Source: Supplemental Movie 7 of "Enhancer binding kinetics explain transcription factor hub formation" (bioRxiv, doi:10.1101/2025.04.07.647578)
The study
The authors use lattice light-sheet imaging of live Drosophila embryos to follow local accumulations ("hubs") of the transcription factor Dorsal in nuclei and at genes being transcribed.

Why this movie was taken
Other movies use reporter transgenes inserted at one common site; this one uses MS2 stem loops (24 copies) knocked into the endogenous genes. Each panel is a 3D rendering of one nucleus in nuclear cycle 14: snail left (teal circle), sog right (magenta circle). snail is expressed in ventral nuclei, sog in lateral ones; sog embryos were female. Gray is Dorsal-mNeonGreen. The circle marks the MS2 transcription site, tracked with MCP-mCherry (not displayed); its position is interpolated between bursts and extrapolated before first signal. Cytoplasm is set to zero, and contrast is adjusted separately for ventral and lateral nuclei, so brightness cannot be compared between panels. Stacks about 9.56 s apart; printed clock 0.16 to 34.40 min. Scale bars 2 µm.

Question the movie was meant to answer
How is Dorsal distributed in the nucleus and at the marked endogenous locus over time, for each gene?

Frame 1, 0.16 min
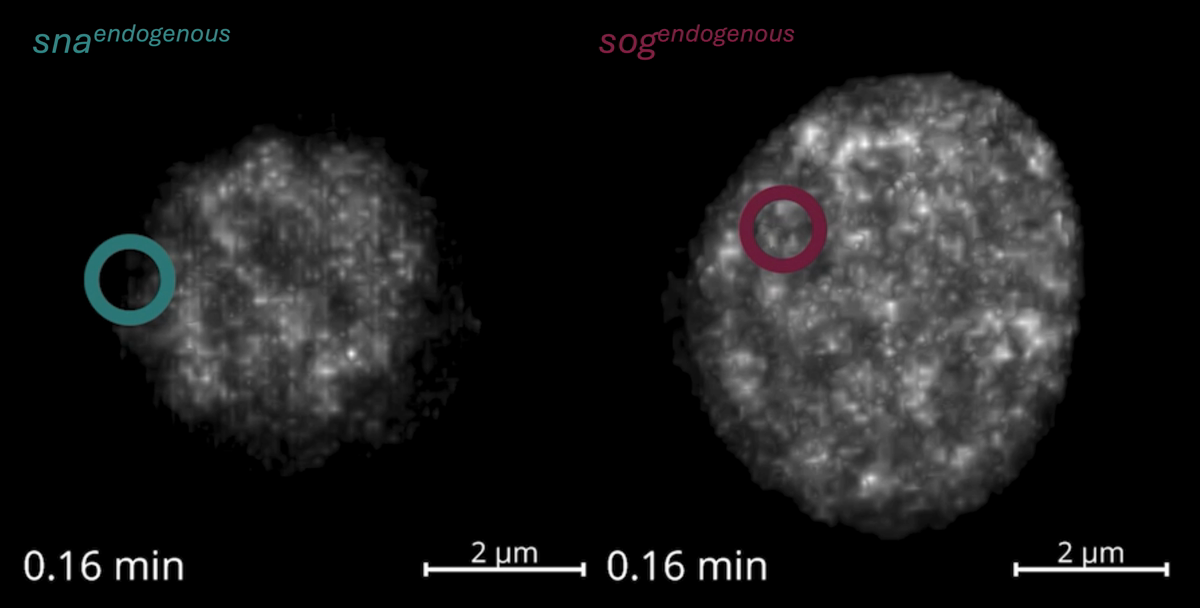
Dorsal, the fly NF-κB protein, carries dorsoventral position into these nuclei. From other work, Toll signalling on the ventral side frees Dorsal from Cactus, so it enters ventral nuclei most strongly and lateral ones less. High Dorsal, with Twist, switches on snail in the future mesoderm; lower Dorsal, helped by Zelda, suffices for sog laterally, while Snail represses sog ventrally. Because the stem loops sit in the endogenous genes, the experiment asks whether Dorsal gathers at each locus in its native chromosomal setting, and for how long.

At this early point in cycle 14, Dorsal is already inside both nuclei and unevenly spread, with small dense clusters, broader patches and depleted regions, possibly nucleolar or compact chromatin. The snail nucleus is about 4 µm across and ragged at its edge, whereas the sog nucleus is about 5 by 6 µm and smooth. The ventral nucleus is probably still re-forming and importing protein after mitosis, though faint signal at the segmentation boundary could also roughen its outline.

Neither locus shows a distinct Dorsal hub. The snail position lies at the nuclear margin with almost no Dorsal, and sog sits amid moderate, patchy Dorsal. Either position may be extrapolated, so neither shows that transcription has begun.

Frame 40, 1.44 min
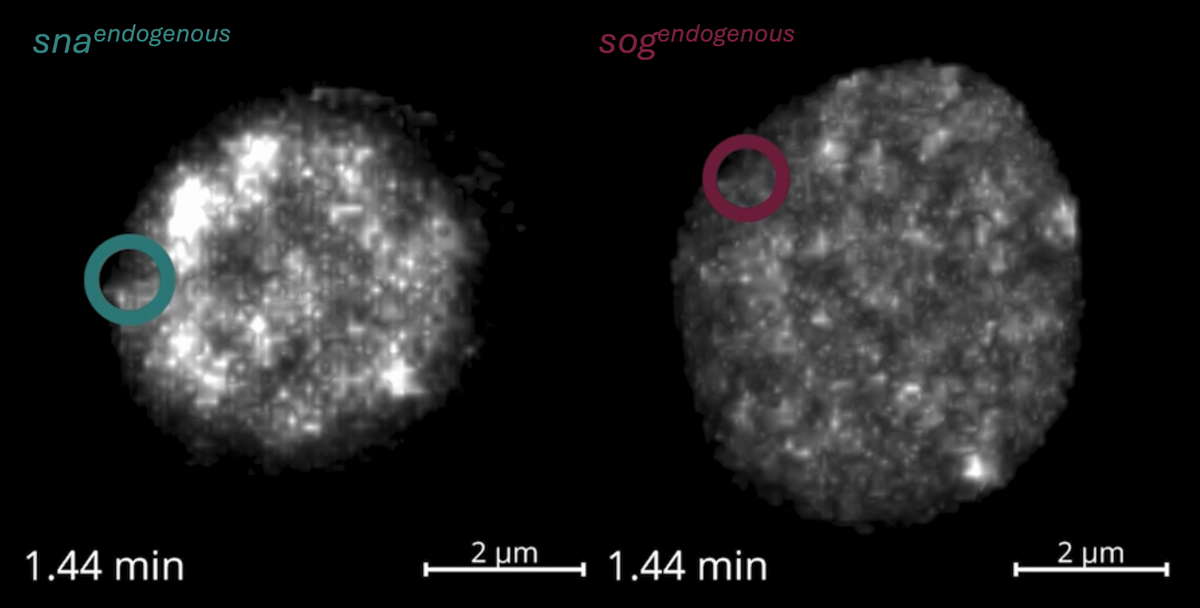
The ventral nucleus is gaining Dorsal: its signal climbs over about 1.3 min, mostly after 0.5 min, while the nucleus widens from about 4 to 4.7 µm and its outline becomes rounder. This supports the earlier idea of post-mitotic import and nuclear growth. The lateral nucleus shows no such rise and is if anything slightly dimmer by the end, as expected if import there has already levelled off or is weaker.

The incoming Dorsal does not spread evenly. From 0.80 min it gathers along the nuclear edge near the snail marker, condensing, loosening and re-forming as two large patches by 1.44 min. These lie beside the marker, not within it, and the marker has not moved as the nucleus changed, so its position is probably extrapolated. Whether the patches involve snail is therefore open. Small Dorsal clusters in the lateral nucleus come and go within tens of seconds. The sog position shifts to the nuclear margin, into a Dorsal-poor area, so no hub persists there.

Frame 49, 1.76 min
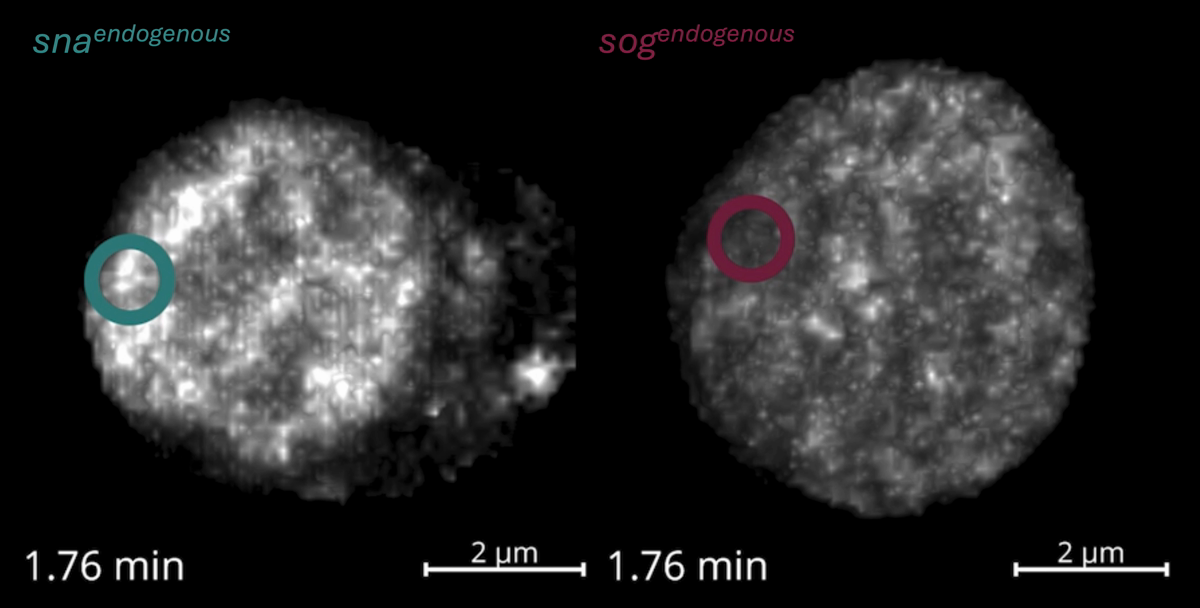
The ventral nucleus is redistributing Dorsal rather than clearly gaining more. The two large patches beside the snail marker shrink by 1.60 min and give way to a more continuous Dorsal-rich band near the nuclear edge by 1.76 min, so they were short-lived accumulations, not stable structures. Dorsal now fills the snail marker for the first time. However, the marker stays fixed while the nuclear edge shifts outward around it by roughly 0.4 µm, so nuclear movement or reshaping could explain this without recruitment to snail. The faint material beside the nucleus changes place between stacks and is probably a neighbouring nucleus or cytoplasm included by segmentation, so it is not evidence of growth.

In the lateral nucleus, a bright peripheral cluster fades, another appears elsewhere at 1.60 min and is gone by 1.76 min, and new ones stand out nearer the centre. Dorsal clusters thus turn over, or move, within about 10 s. The sog position moves inward but remains relatively Dorsal-poor, with no hub.

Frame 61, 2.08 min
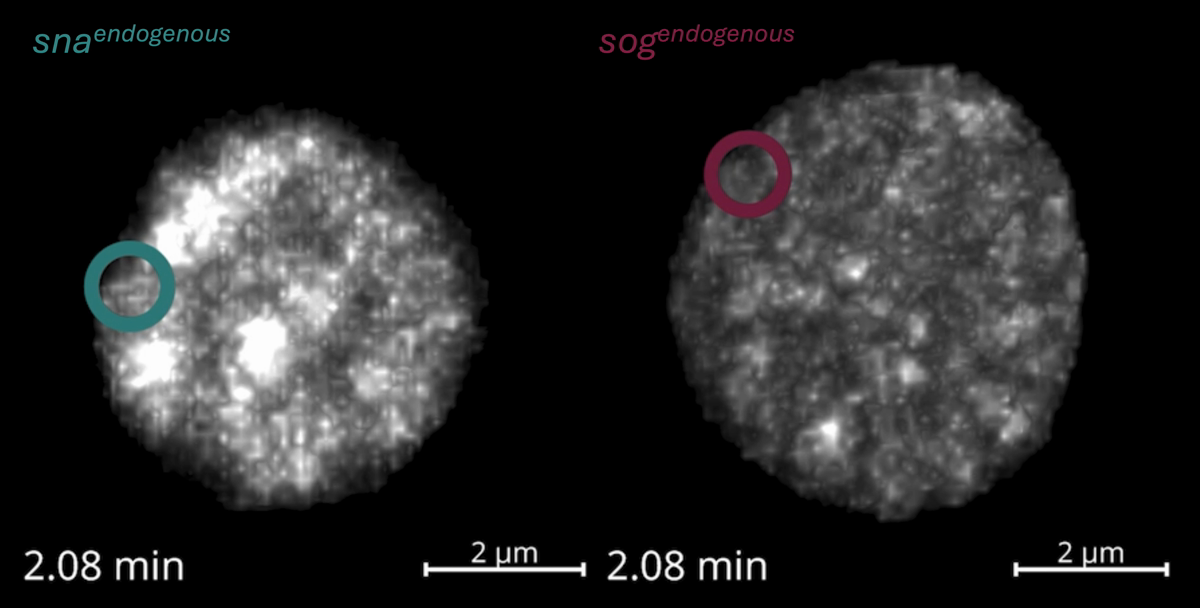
The ventral nucleus now concentrates Dorsal into a few large accumulations. One brightens at the nuclear edge beside the snail marker by 1.92 min, then spreads along the edge; a second strengthens on the marker's other side. A third, about 0.6 µm wide, stands out in the interior by 2.08 min, where Dorsal was much weaker one stack earlier. So fast a change suggests mobile Dorsal redistributing among binding sites, though chromatin movement or overlap in depth could contribute. Edge patches have returned near the marker, so my "short-lived" reading should allow for recurrence at favoured regions.

The marker itself loses Dorsal and again straddles the nuclear edge, weakening any case for recruitment to snail. The faint material beside this nucleus vanishes by 1.92 min, as expected for a segmentation error.

In the lateral nucleus, some clusters fade while one near the margin brightens. The sog position shifts about 0.8 µm in the last stack but stays Dorsal-poor; a small spot inside it at 1.92 min does not last.

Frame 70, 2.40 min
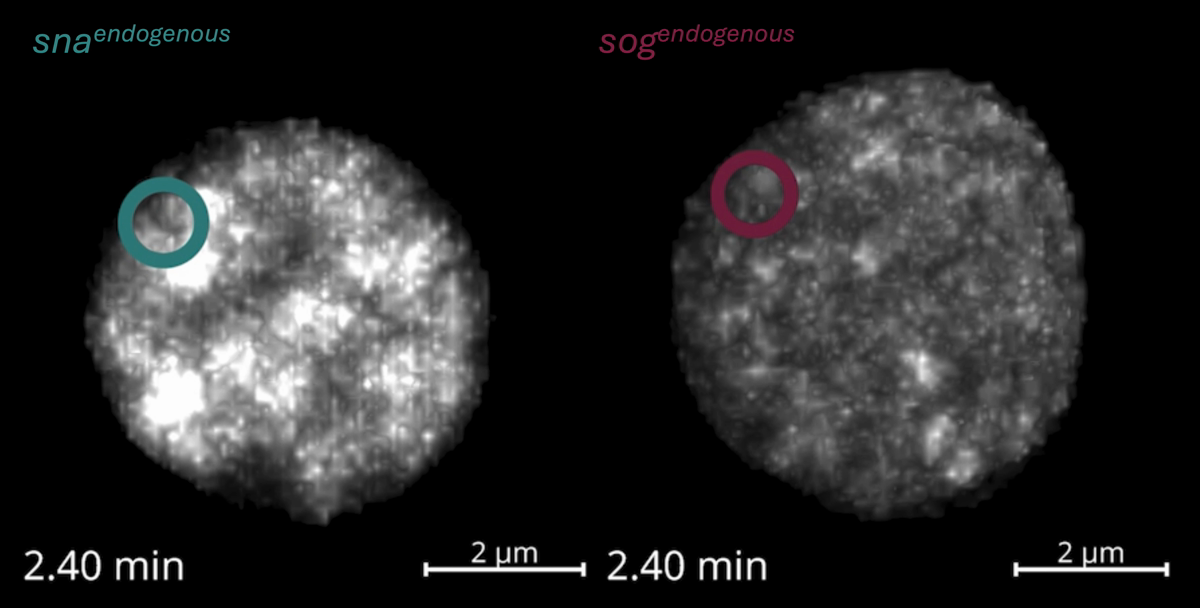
The ventral nucleus keeps rearranging its Dorsal. The large interior accumulation breaks into smaller spots by 2.24 min, so it lasted only about one stack. By 2.40 min new patches occupy the centre and far side, and a dense accumulation about 0.7 µm wide forms near the edge. Such turnover fits mobile Dorsal exchanging among binding regions, though chromatin motion probably contributes.

The snail marker, fixed until 2.24 min, jumps about 0.9 µm by 2.40 min. Its position may now be guided by a detected MS2 signal, but MCP is not shown, so onset of transcription remains a guess. At the new position Dorsal is dense immediately on the nuclear-interior side but only moderate within the marker. This is the closest association so far, yet one stack cannot distinguish a snail hub from a neighbouring patch.

In the lateral nucleus, the bright cluster near the margin is gone by 2.24 min, and others appear by 2.40 min. Sog gains only faint, diffuse Dorsal, with no distinct hub.

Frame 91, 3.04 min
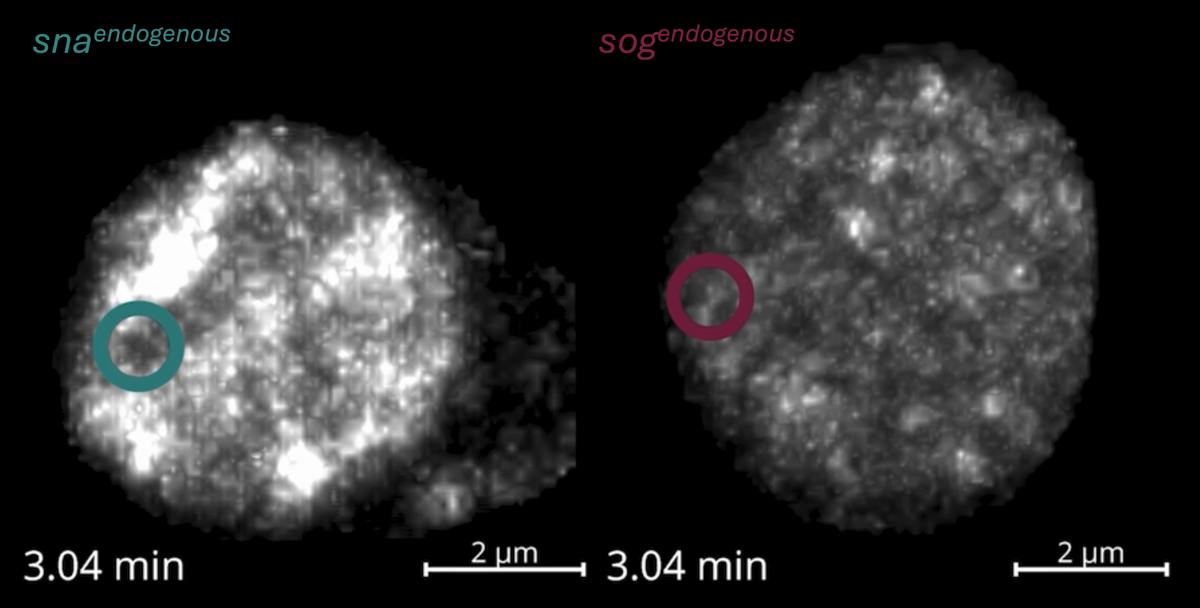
The ventral nucleus stops filling with Dorsal during this interval: its signal reaches about twice the starting level by 2.72 min and then holds, so import and export are probably coming into balance, although the brightest patches saturate the display. Dorsal comes and goes at the marked snail position without settling there. It partly fills the marker at 2.56 min, is sparse at 2.72 as the marker straddles the edge, fills it again at 2.88, and is sparse at 3.04 while a dense band about 2 µm long forms alongside. This could mean brief Dorsal contacts with snail, but the marker makes two nearly equal steps of about 0.9 µm after 2.72 min, which looks like interpolation. The true locus may therefore lie in the neighbouring Dorsal.

Some accumulations outlast one stack: one at the far edge persists from 2.72 to 3.04 min, and another recurs in roughly the same region throughout. Mobile molecules probably repopulate favoured chromatin regions.

In the lateral nucleus, clusters fade, return and shift between stacks. Sog slides about 1.4 µm along the margin and stays Dorsal-poor, gaining only a faint spot at 3.04 min, so no sustained hub is visible.

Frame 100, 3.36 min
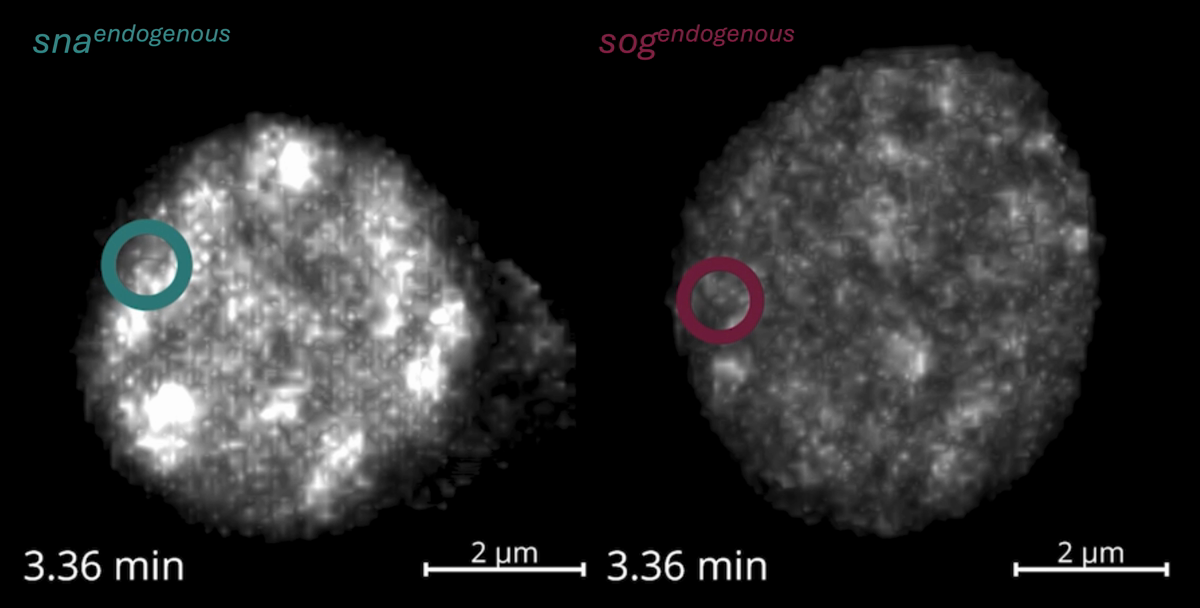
The ventral nucleus disperses its long Dorsal band and concentrates Dorsal elsewhere, without a clear change in overall amount or nuclear size. The band shrinks to its far end by 3.20 min and is gone by 3.36, when compact accumulations stand out at two separate edge regions. Mobile Dorsal is probably exchanging among chromatin sites, although chromatin movement could carry clusters too.

The snail marker moves about 0.9 µm inward, then 0.6 µm back to the margin, reaching roughly where the band had been after it dispersed. It holds moderate Dorsal at 3.20 min; by 3.36 its inner part is brighter while its outer part overlaps the Dorsal-poor edge. That could be brief contact, but it gives no sustained snail hub. The change of direction argues against simple interpolation across the whole path, though MCP is not shown.

In the lateral nucleus, one interior cluster persists from 3.20 to 3.36 min as others fade. Sog barely moves and stays Dorsal-poor; a cluster appears about 0.8 µm away, outside the marker.

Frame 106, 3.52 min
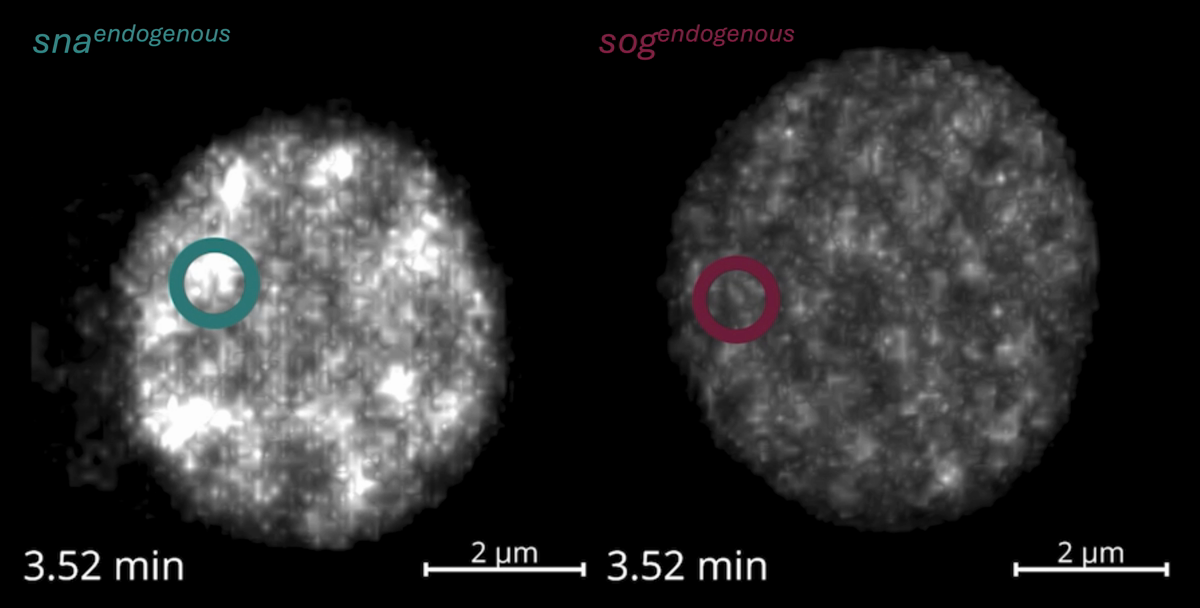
The ventral nucleus now has dense Dorsal filling most of the snail marker, the strongest overlap so far. The marker moves about 0.9 µm, but the whole nucleus shifts roughly 0.4 µm the same way, so snail's position moves only about half that distance relative to the nucleus, inward from the Dorsal-poor edge. Either Dorsal has gathered at snail, or the marker has moved onto an existing Dorsal-rich region; a single stack cannot tell these apart, and MCP is not shown to confirm transcription.

Two accumulations, at opposite ends of the nucleus, keep their relative places through the shift, one spreading and the other weakening. Those on the side away from snail disperse or relocate, and new patches form. Favoured regions thus hold Dorsal across stacks while others turn over, supporting repopulation of preferred chromatin.

In the lateral nucleus, the interior cluster and the one near sog disappear, leaving finer, more even Dorsal. Sog moves about 0.2 µm inward and holds only faint signal, with no hub.

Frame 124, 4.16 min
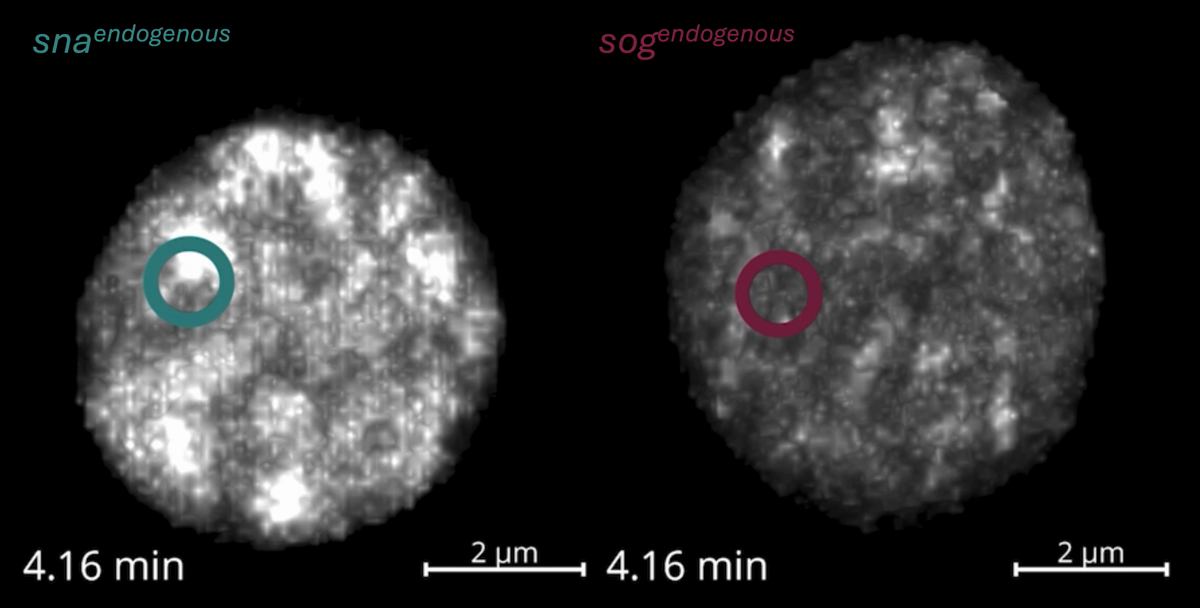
The ventral nucleus brings Dorsal back to snail after losing the strong overlap at 3.52 min. By 3.68 min the marker has moved about 0.9 µm to the Dorsal-poor edge, so that overlap lasted one stack. It returns inward by 3.84 min and then shifts less than about 0.2 µm. Within this nearly stationary marker, Dorsal stands about 1.2 times the typical nuclear level at 3.84 min and stays there through 4.16. Its arrangement changes instead: it is denser toward the nearby nuclear edge at first, then packs into a compact cluster on another side that extends beyond the marker. The amount of Dorsal at snail is thus steadier than its form, as expected if molecules exchange among nearby sites, although chromatin or neighbouring clusters could also move in.

Elsewhere, Dorsal accumulations persist or recur along several parts of the nuclear edge, while one disperses at 4.00 min and partly re-forms, supporting favoured regions. The nucleus enlarges by only a few percent in outline, probably slowing growth.

In the lateral nucleus, clusters appear at 3.84 min, fade by 4.00 and others form by 4.16. Sog drifts inward about 0.6 µm in small, steady steps, possibly interpolated, and remains without a hub.

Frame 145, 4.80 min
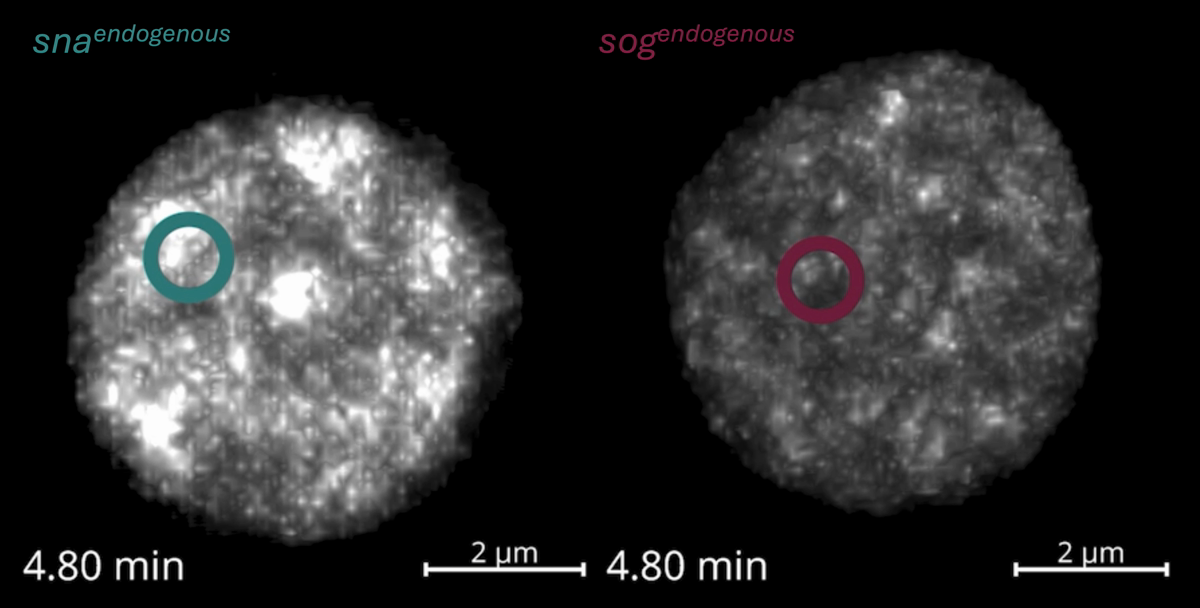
The ventral nucleus keeps Dorsal around snail more consistently than before. The marker stays in nearly the same part of the nucleus, yet Dorsal in and beside it changes: the cluster from 4.16 min persists in altered form at 4.32, giving it a second stack. Only moderate Dorsal remains at 4.48 and 4.64, before dense signal returns at 4.80 along the marker's outer side. Repeated local gathering is now more plausible than marker motion alone, although the dense regions extend beyond the marker and could belong to neighbouring chromatin.

Near the nuclear centre, a small Dorsal spot at 4.48 min becomes a streak, then a compact accumulation about 0.6 µm wide at 4.80. It lies about 1.4 µm from snail, so large accumulations also form away from this gene. The one at the lower edge disperses after 4.32 min.

In the lateral nucleus, a bright cluster appears at 4.48 min and weakens by 4.64. Sog continues its smooth inward drift of about 0.5 µm, possibly interpolated, with only faint spots and no hub.

